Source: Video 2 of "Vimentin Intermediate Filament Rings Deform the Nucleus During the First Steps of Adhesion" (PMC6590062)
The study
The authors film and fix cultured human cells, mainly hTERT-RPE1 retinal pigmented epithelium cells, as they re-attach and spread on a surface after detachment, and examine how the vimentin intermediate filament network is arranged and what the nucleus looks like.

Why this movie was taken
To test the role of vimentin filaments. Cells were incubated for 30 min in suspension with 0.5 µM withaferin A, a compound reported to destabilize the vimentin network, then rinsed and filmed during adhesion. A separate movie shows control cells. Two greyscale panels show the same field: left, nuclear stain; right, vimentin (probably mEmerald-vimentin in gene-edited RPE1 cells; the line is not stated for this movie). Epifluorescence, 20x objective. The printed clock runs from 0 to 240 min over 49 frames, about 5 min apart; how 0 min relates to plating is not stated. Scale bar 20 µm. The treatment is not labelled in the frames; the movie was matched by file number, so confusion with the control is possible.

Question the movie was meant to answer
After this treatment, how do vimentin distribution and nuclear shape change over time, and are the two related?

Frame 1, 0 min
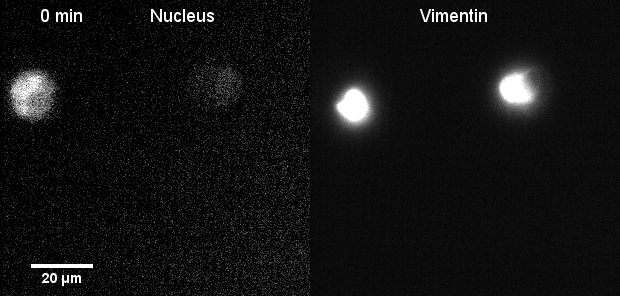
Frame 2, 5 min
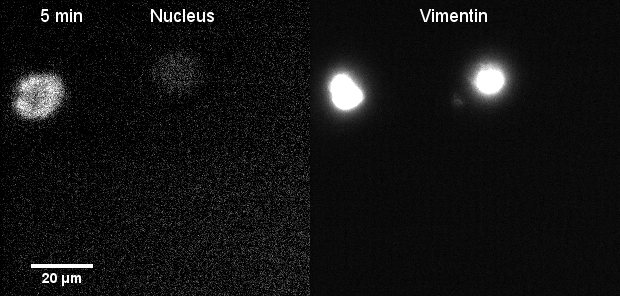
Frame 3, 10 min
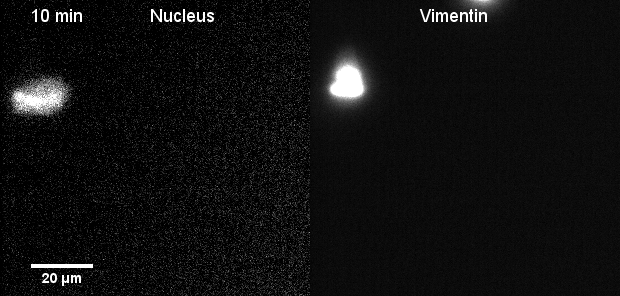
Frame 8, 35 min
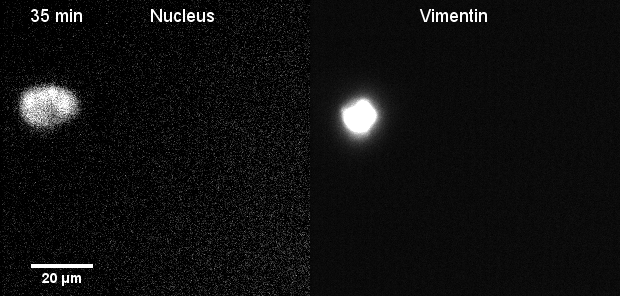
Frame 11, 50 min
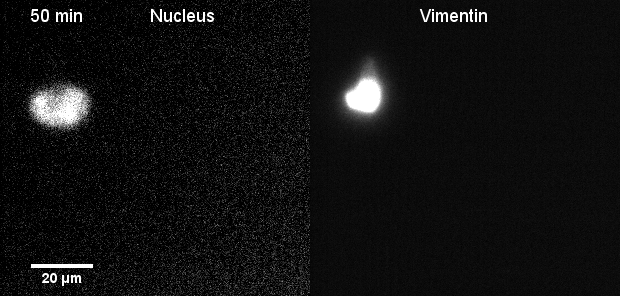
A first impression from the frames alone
Vimentin circles the nucleus in one handed sense that slows and probably continues after the cell settles. Seen: from 35 to 105 min the mass passes the same sides of the nucleus in one order, clockwise as displayed. The 0 to 35 min side-swaps, described earlier as rocking, also fit this sense. By eye, the mass recurs on one long side near 15-20, 35-40, 60-65 and 95 min, and opposite it near 10, 25, 50 and 80 min, so each turn lengthens from about 15-20 to about 30-35 min. It then takes about 80 min to move another quarter turn (105 to 185 min), mostly in the same sense and now with the nucleus. From 80 to 115 min the nucleus also loops the same way, as if both turn about a common centre. Inference: one persistent rotation may be braked as attachment strengthens, rather than random rolling followed by a stop. Chiral actin swirling is known in spreading fibroblasts and could drive it; fluid flow or passive tumbling could too. Early steps near 180 degrees per frame leave direction ambiguous, and this is one cell of unverified treatment.

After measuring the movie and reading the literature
Vimentin clump circles the nucleus, then stops
In one barely attached human cell, a dense clump of vimentin travels round the nucleus in the same direction for more than two turns, with a dent in the nucleus facing it, and then almost stops, about when the authors' pictures of this cell's first vimentin ring begin.

This is one cell. The movie has no membrane, actin, z or flow marker, so what drives the motion is untested, and handedness cannot be read from a single cell of unknown image orientation.

The movie shows a small, weakly attached cell filmed from 1 h 15 min after plating, following withaferin A treatment and rinsing. A compact vimentin mass sits against its nucleus. The first reader saw the mass circle in one sense and slow down.

The core is real. From 35 to 120 min 17 of 17 steps are clockwise as displayed; from 35 to 115 min the turn is 821°, or 2.3 turns, at every threshold. The nucleus channel alone says the same: its dent moves clockwise in 14 of 14 steps from 35 to 105 min, by 810-828°. Shuffled or phase-randomised data rarely do this. Weak points are an 8-pixel vertical panel shift, which halves the turn but fits the dent worse, and a vimentin point that was clear in only 9 of 24 frames, agreeing in 8.

Two parts need trimming. Before 35 min the mass jumps nearly half a turn between some frames. The dent favours clockwise, 7 of 7, but several steps are close to 180°, so rocking is not excluded. The securely measured rate is 12-13°/min until 90 min and falls to 1.4°/min by 110-120 min; earlier slowing depends on the ambiguous phase. Later, mass and nuclear axis turn slowly together (-84° and -83°), then the mass goes back 82°, so one rotation throughout is not supported.

The nucleus loops too, and the midpoint moves away from the mass rather than sideways. A cell circling tightly, nucleus ahead, fits at least as well as internal swirling; passive tumbling remains open. Braking by attachment is inferred from timing only. Slip of the mass round a fixed nucleus is suggested by the axis, but the nucleus is almost round when the axis swings, so rolling could look the same.

Neither of two control cells circles, but they had rings from the start, so the drug's role cannot be judged.

The paper does not report the motion; Supplementary Figure 2C starts with this cell just after it. The nearest paper opened describes slow, lasting clockwise rotation in spread Caco-2 cells, driven by actomyosin. What is left as new is a fast, brief circling of a vimentin knot in one re-attaching cell.

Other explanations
1. Passive tumbling or convection of a loose cell (about 30%). For: the neighbour leaves by 10 min; only 1 cell. Against: no reversal over 80 min and the cell is not swept away. Medium flow could not be measured.
2. Rolling about a tilted axis, seen in projection (a geometry, compatible with active or passive drive; about 40% for 0-35 min). For: early path narrow (sd 1.7 by 3.6 µm), nuclear long axis stays horizontal, and nuclear aspect ratio later falls to 1.1-1.2 at 85-100 min before returning to 1.65 or more, as a change of view would give. Against after 35 min: path nearly round (3.7 by 2.9 µm).
3. Rocking in 0-35 min (about 20%). For: alternating near-half-turn steps. Against: 7/7 clockwise dent steps, themselves partly near 180°.
4. Chiral actin swirling with fixed handedness (about 10%, within the active reading). For: precedent in Caco-2. Against: 1 cell, unknown image parity, rate about 780°/h against about 50°/h there.
5. Noise or segmentation artefact (below 3% for 35-115 min). Against: 16 threshold pairs, registration-free dent test, nulls.
6. Aliasing (about 5% for 35-115 min). Against: steps shrink smoothly to single digits without reversal.
7. Withaferin A as cause: cannot tell. One treated cell against two control cells that already had rings at the start.

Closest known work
Nearest opened: PMC12387757 (eLife 2025; passages read). Isolated Caco-2 cells turn nucleus and cytoplasm clockwise seen from above, about 50°/h, for over 8 h, driven by actomyosin; debris circulates at about 190-400°/h. Same: persistent one-way circulation in a single epithelial-type cell. Differs: flat spread cells, no vimentin followed, slower, persistent. Left as new here, in 1 cell: a vimentin knot and a travelling nuclear dent going round at about 12°/min during re-attachment, then stopping.
Cited there, not opened: Chin et al. 2018, isolated MDCK cells in 3D culture whose nuclei and whole cells rotate either way with a bias; probably nearer for a rounded cell (not returned by).
Abstracts only: PMC6432717, chiral actin swirling in confined fibroblasts; PMC3376126, withaferin A gathers vimentin into a perinuclear aggregate, no circling mentioned; PMC11647624, vimentin in nuclear concavities, no motion mentioned; PMC6050267, rotating stress fibres in keratocytes.
No search returned a circling vimentin knot; ten searches cannot prove absence.

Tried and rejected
Threshold artefact (16 pairs) and registration error (dent test) rejected as the source of the 35-115 min circling. Shuffled and phase-randomised nulls rejected. Failed or adverse: vimentin skew measure (R=0.04); vimentin point clear in only 9 of 24 frames, one of them off by 117°; 8 px vertical shift drops the total to -434°; one dent step reverses at 110-115 min at four of five thresholds; ellipse correction did not settle 0-35 min. Withdrawn: my earlier wording that the first vimentin extension appears as circling ends, because pointed extensions are present from 25 min. Lock as a lasting state rejected (mass +82°, axis +8° after 185 min). Control right-hand cell: net turn up to 306° in 80 min includes a jump at 80 min and jitter when the mass overlies the nucleus, so not counted as circling.

